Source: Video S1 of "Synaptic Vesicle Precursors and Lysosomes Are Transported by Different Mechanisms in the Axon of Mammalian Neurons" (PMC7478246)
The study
The authors film fluorescently tagged lysosomal and synaptic vesicle (SV) proteins in axons of cultured rat and mouse neurons to examine how the organelles carrying them are transported.

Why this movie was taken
It illustrates the live-imaging and photobleaching method. The cell is most likely a rat hippocampal neuron (species not printed), transfected at day 4 in culture and imaged a day later by spinning-disk confocal. Top: live proximal axon segment; LAMP1-RFP (red) marks vesicles the authors call lysosomes, SYG1-GFP (green) is the SV protein synaptogyrin 1, and yellow is overlap. Bottom: kymographs of each channel (inverted grey) and a traced merge: red or green lines, one marker; blue, both. Soma is left, axon tip right; time runs down. PB marks photobleaching, done after about 10 s of recording to make fainter vesicles easier to see, followed by about 5 min more. Methods: one frame per 0.4 s, 50 µm segments. Printed clock 0 to 298 s; no scale bar.

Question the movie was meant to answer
How do vesicles carrying each marker move along the axon, and do the two markers travel together or separately?

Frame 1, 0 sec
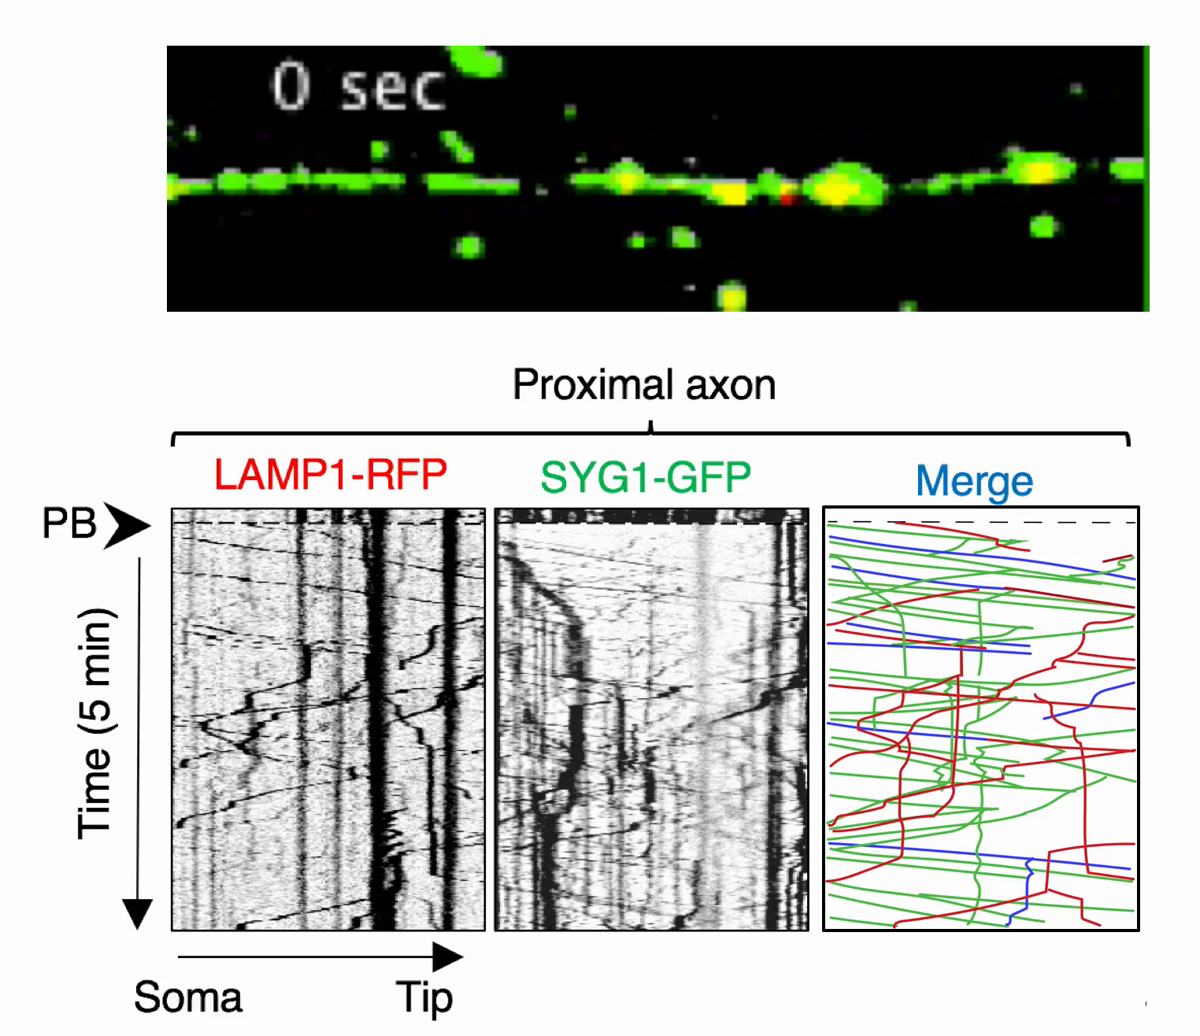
This neuron is building its axon and must supply it from the soma, where most membrane proteins are made. In axons generally, microtubules point their plus ends toward the tip; kinesins carry vesicles outward along them and dynein carries cargo back. Synaptogyrin 1 (SYG1-GFP) normally leaves the soma in synaptic vesicle precursors. LAMP1-RFP marks lysosome-related organelles, though LAMP1 also sits on late endosomes and on carriers of new lysosomal protein, so it does not by itself prove a degradative lysosome. The experiment asks whether the two proteins share a carrier, which joint movement would show far better than a single overlap.

Before bleaching, the proximal axon is so loaded with SYG1 that its signal forms an almost continuous strand with swellings, hiding any faint vesicles passing through. LAMP1 is confined to a few spots, most lying within SYG1-rich stretches and one largely free of SYG1. That overlap may mean shared membrane, or merely separate organelles crowded in a thin axon below the resolution limit. The two largest double-labelled swellings match persistent vertical LAMP1 tracks in the kymograph, so they are probably parked organelle clusters rather than cargo in transit. Bleaching should remove this resident signal, letting unbleached vesicles entering the segment stand out.

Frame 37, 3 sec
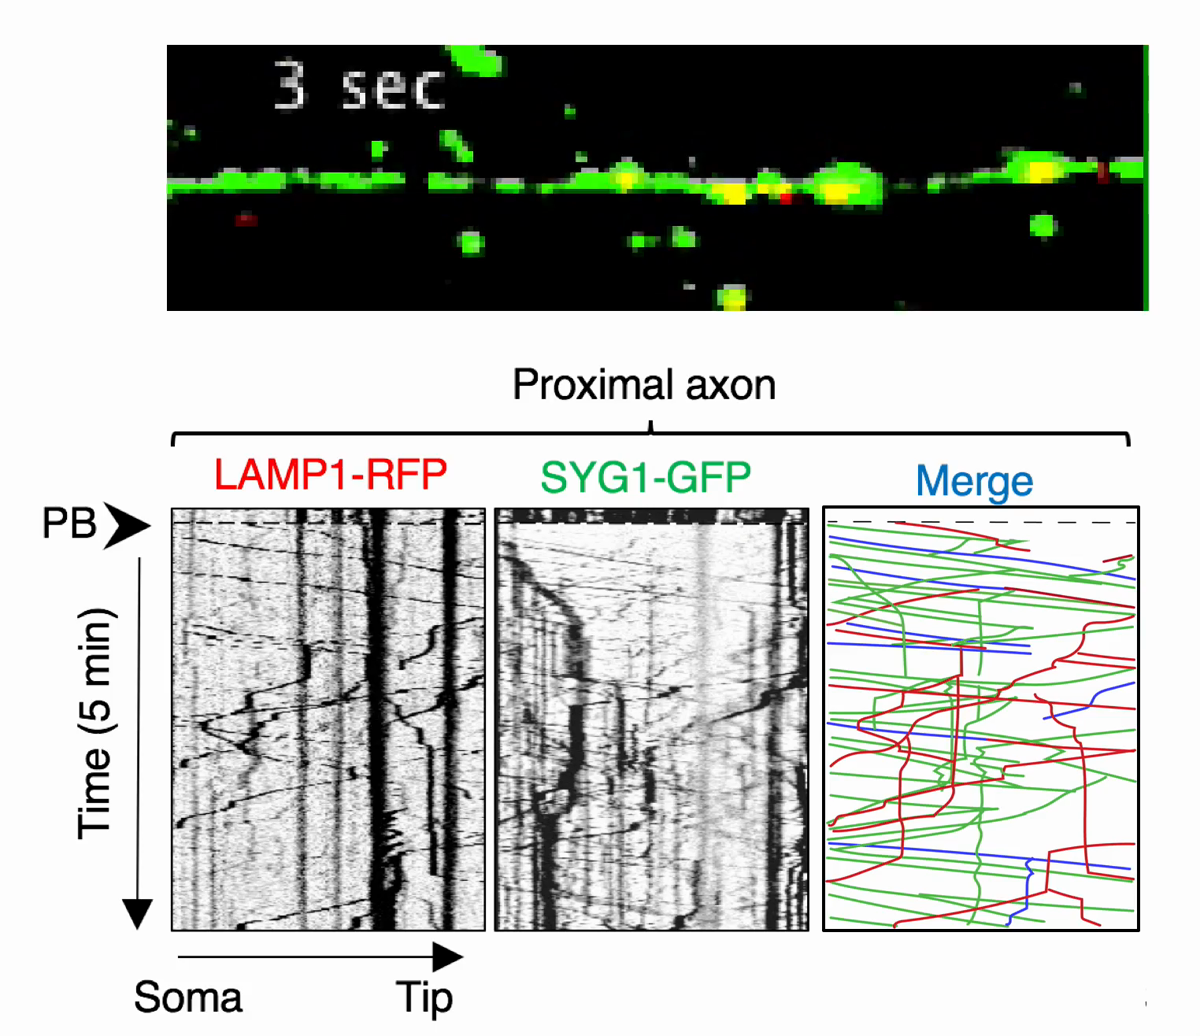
Small SYG1 carriers are probably moving through the axon while the larger organelle clusters stay parked. Between the soma-side strand and the first double-labelled swelling, SYG1 now occupies part of a former gap, while a new break has opened in the neighbouring stretch. Fast axonal transport, typically about 1 µm/s, could shift vesicles a few micrometres in 3 s, enough for this rearrangement. But the vesicles are too crowded to follow individually, so direction remains unknown and flicker in dim stretches could contribute.

The main double-labelled swellings have not moved, as expected of stationary clusters, though 3 s is a short test. The LAMP1 spot that was largely free of SYG1 also holds its place, but LAMP1 now overlaps the SYG1 patch on its soma side. That could be a small LAMP1 carrier arriving, or dim signal crossing threshold; it does not show shared membrane. A faint LAMP1 spot near the tip-side end is equally uncertain. Bleaching has not yet occurred.

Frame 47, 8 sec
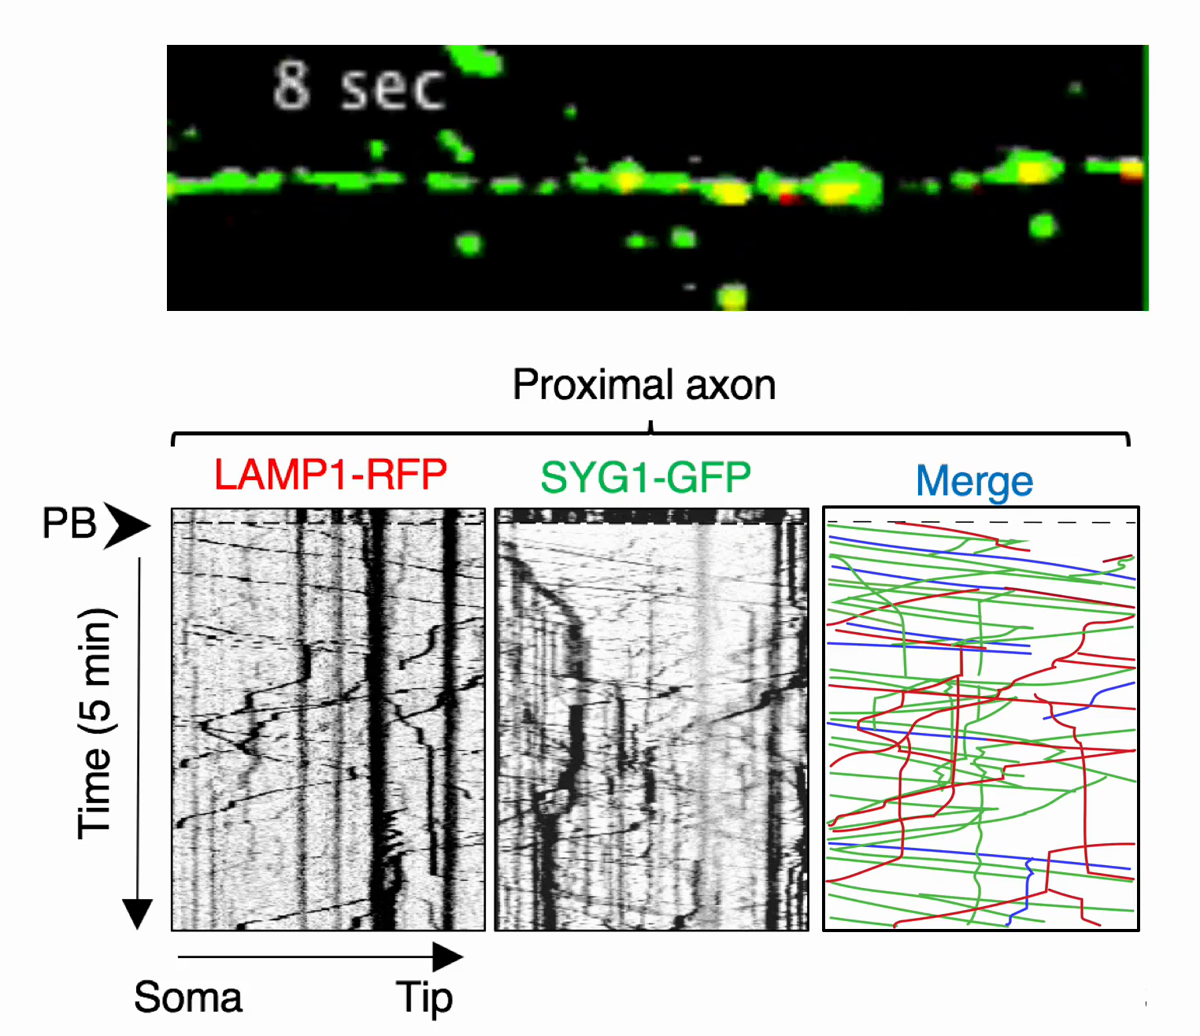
Dynein is probably carrying a small LAMP1 carrier back toward the soma, so the faint tip-side spot I called uncertain now looks real. Within about a second of the last note, LAMP1 signal shifted from just beyond the last double-labelled swelling to its tip-side flank, then was lost against the swelling. If the strip is about 50 µm long, that is roughly 1–2 µm, within the range of fast transport. A very faint LAMP1 spot now on the soma side could be the same carrier after passing, but its path through the swelling was not resolved.

Another LAMP1 spot has just appeared at the tip-side edge, beside and partly over SYG1. It may be entering from the distal axon, but one sighting gives neither direction nor shared membrane. The large swellings still hold their places, strengthening the case for parked clusters, while the thinner SYG1 stretches between them keep breaking up and refilling, as passing vesicles could cause.

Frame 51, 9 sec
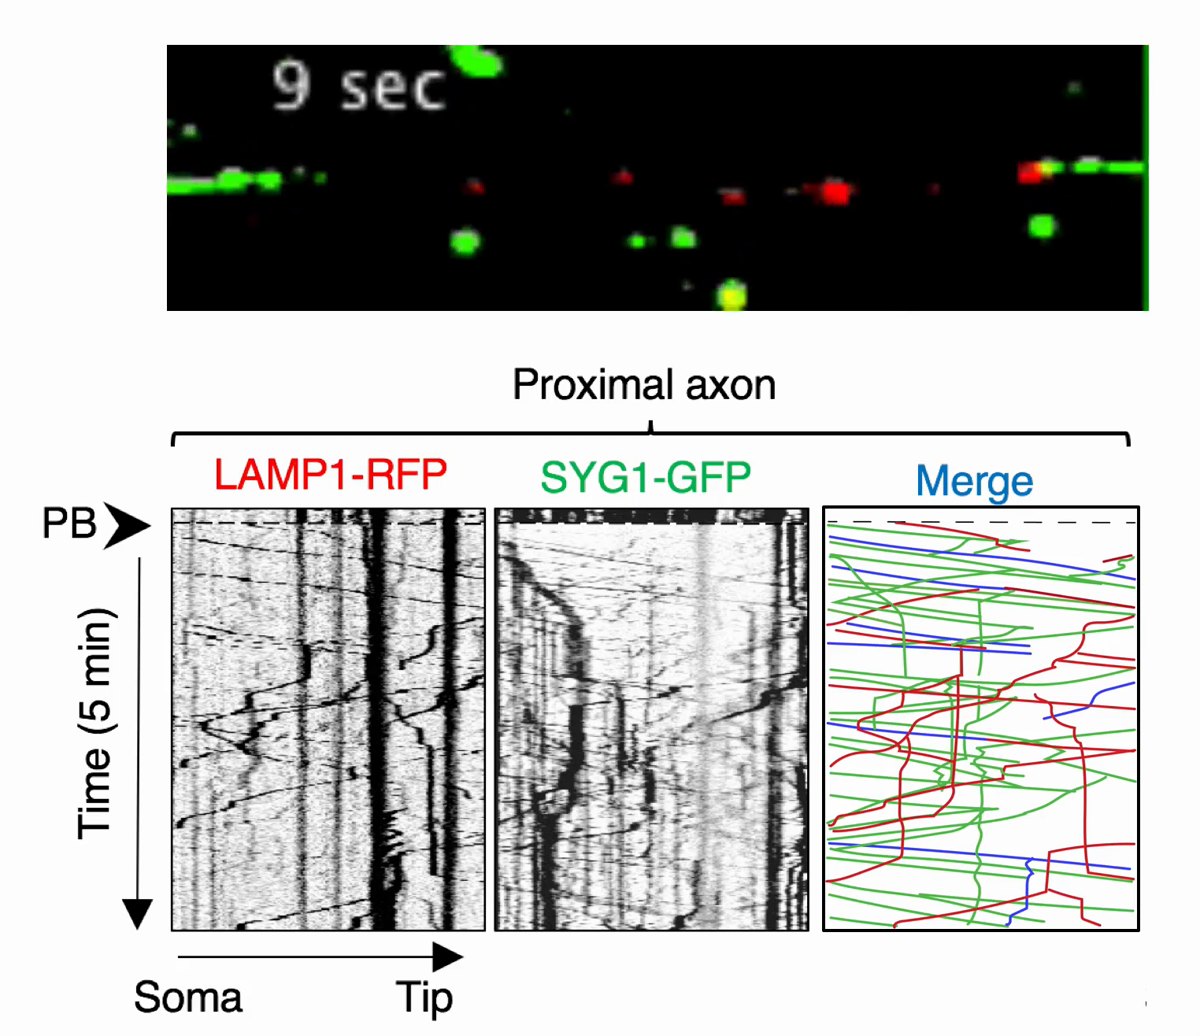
The loss of SYG1 from the middle of the axon is the photobleach, not vesicle departure: within about a second SYG1 vanishes there but survives at both ends and in most neighbouring structures. These ends now hold the unbleached SYG1 that can enter. Two faint SYG1 dots at the soma-side border could be the first arrivals or incompletely bleached vesicles.

The organelles themselves are probably still in place, because the main LAMP1 spots hold their positions, though several look dimmer, perhaps partly bleached too. They now look LAMP1-only, but their SYG1 has merely been made invisible, so this does not show separate carriers.

A LAMP1 spot appears nearer the soma, where none was visible before. It may be a mobile carrier, since the tracing shows a tip-directed LAMP1 vesicle starting near there just after bleaching. The spot at the tip-side edge is gone; whether it left or faded is unresolved.

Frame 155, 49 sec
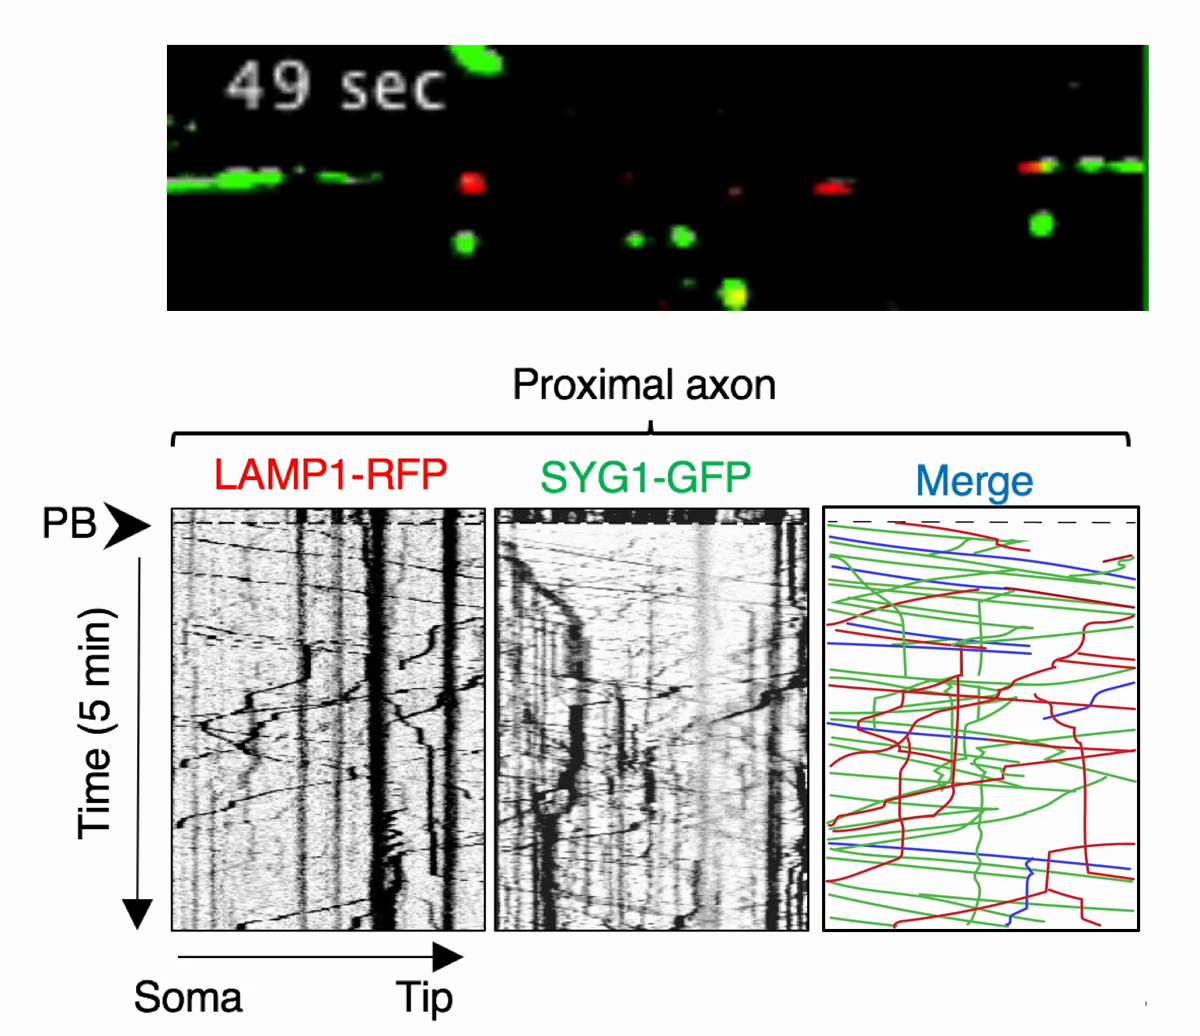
Kinesin is probably driving LAMP1 carriers out of the soma, one after another. The LAMP1 spot first seen just after the bleach ran tipward at about 1.5 µm/s (50 µm strip) and was lost at a faint parked LAMP1 spot by about 19 s. At about 20 s another appeared ahead of the soma-side SYG1 strand, passed the main parked swelling and neared the last one by 42 s, again at about 1.5 µm/s, typical of fast axonal transport. The LAMP1 spot now on the soma side is probably a further carrier, perhaps the double-labelled signal seen at the soma edge 7 s earlier.

These spots look LAMP1-only in the bleached zone, yet the tracing shows two-marker runs toward the tip in this period, so their SYG1 may simply be too faint to display.

A SYG1 patch has instead crept tipward into the bleached zone at roughly 0.1–0.2 µm/s, matching the thick slanting kymograph track. It is probably a vesicle cluster or larger organelle that pauses often. The middle stays largely SYG1-dark, so the parked clusters exchange little visible SYG1 over 40 s.

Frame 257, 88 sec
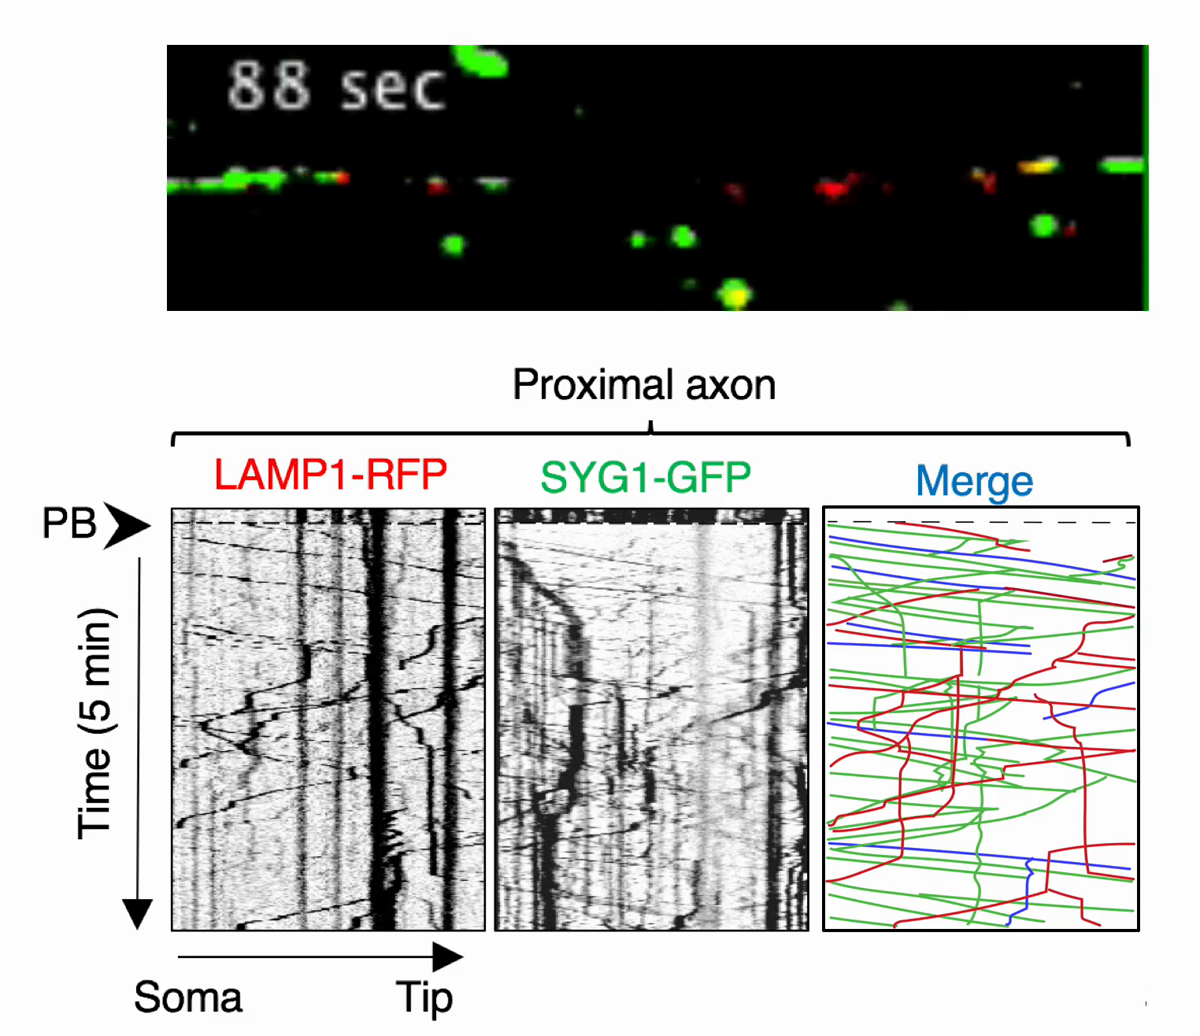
Kinesin and dynein are probably both working on LAMP1 carriers here. The soma-side spot I called a further carrier ran tipward past the main parked swelling within about 13 s, at roughly 1–2 µm/s on the assumed 50 µm scale. Two more LAMP1 spots have now emerged near the soma, one touching SYG1. The leading one was double-labelled as it moved about 1.5 µm between 84 and 86 s, then showed LAMP1 alone. The tracing puts tip-directed runs here, some two-marker and one LAMP1-only, so co-transport is plausible, though this run was too short to settle it.

At the tip side, a LAMP1 spot has appeared just somaward of the last swelling. It matches a traced carrier that enters from the distal axon, pauses there and later continues toward the soma. A small SYG1 spot already sat there, so their overlap could be an encounter rather than shared membrane.

The slow SYG1 patch advanced until about 75 s, then stalled, as its kymograph track turning vertical predicts. SYG1 now overlaps the last swelling steadily, yet the main one stays dark, so visible SYG1 exchange differs between parked clusters.

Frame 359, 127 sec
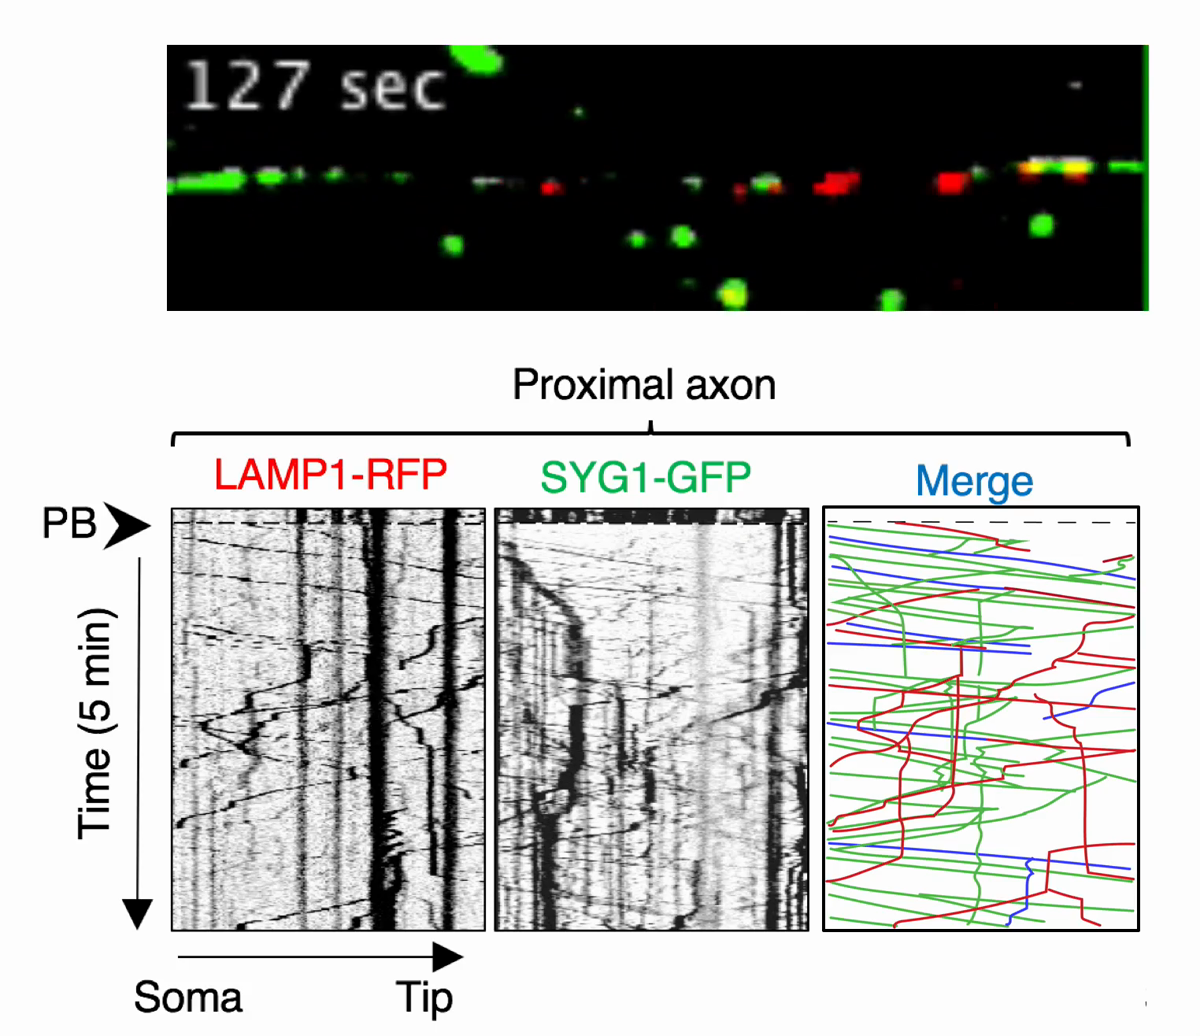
Motors are probably competing on the same LAMP1 carriers. At least one of the carriers that left the soma side ran on to the main swelling by about 102 s. Another stopped in the SYG1-dark middle for about 24 s, then turned back at about 120 s and appears nearer the soma at 127 s, almost 5 µm back on the assumed scale. The LAMP1 kymograph shows the same vertical pause followed by stepwise somaward movement, so this is probably a reversal from kinesin-led to dynein-led transport.

The tip-side LAMP1 carrier also resumed its somaward trip, then paused again and was lost from view short of the main swelling. The SYG1 spot beside it stayed behind, which favours an encounter over shared membrane. A SYG1 carrier without visible LAMP1 then ran somaward past the last swelling at about 120 s; SYG1 on the soma side of the main swelling since 125 s may be the same carrier.

At about 120 s, overlapping LAMP1 and SYG1 appeared beyond the last swelling, and by 127 s it lay against it. That fits the traced two-marker carrier entering from the distal axon, so the markers may travel together here. The bright LAMP1-only spot now between the two swellings has no resolved origin.

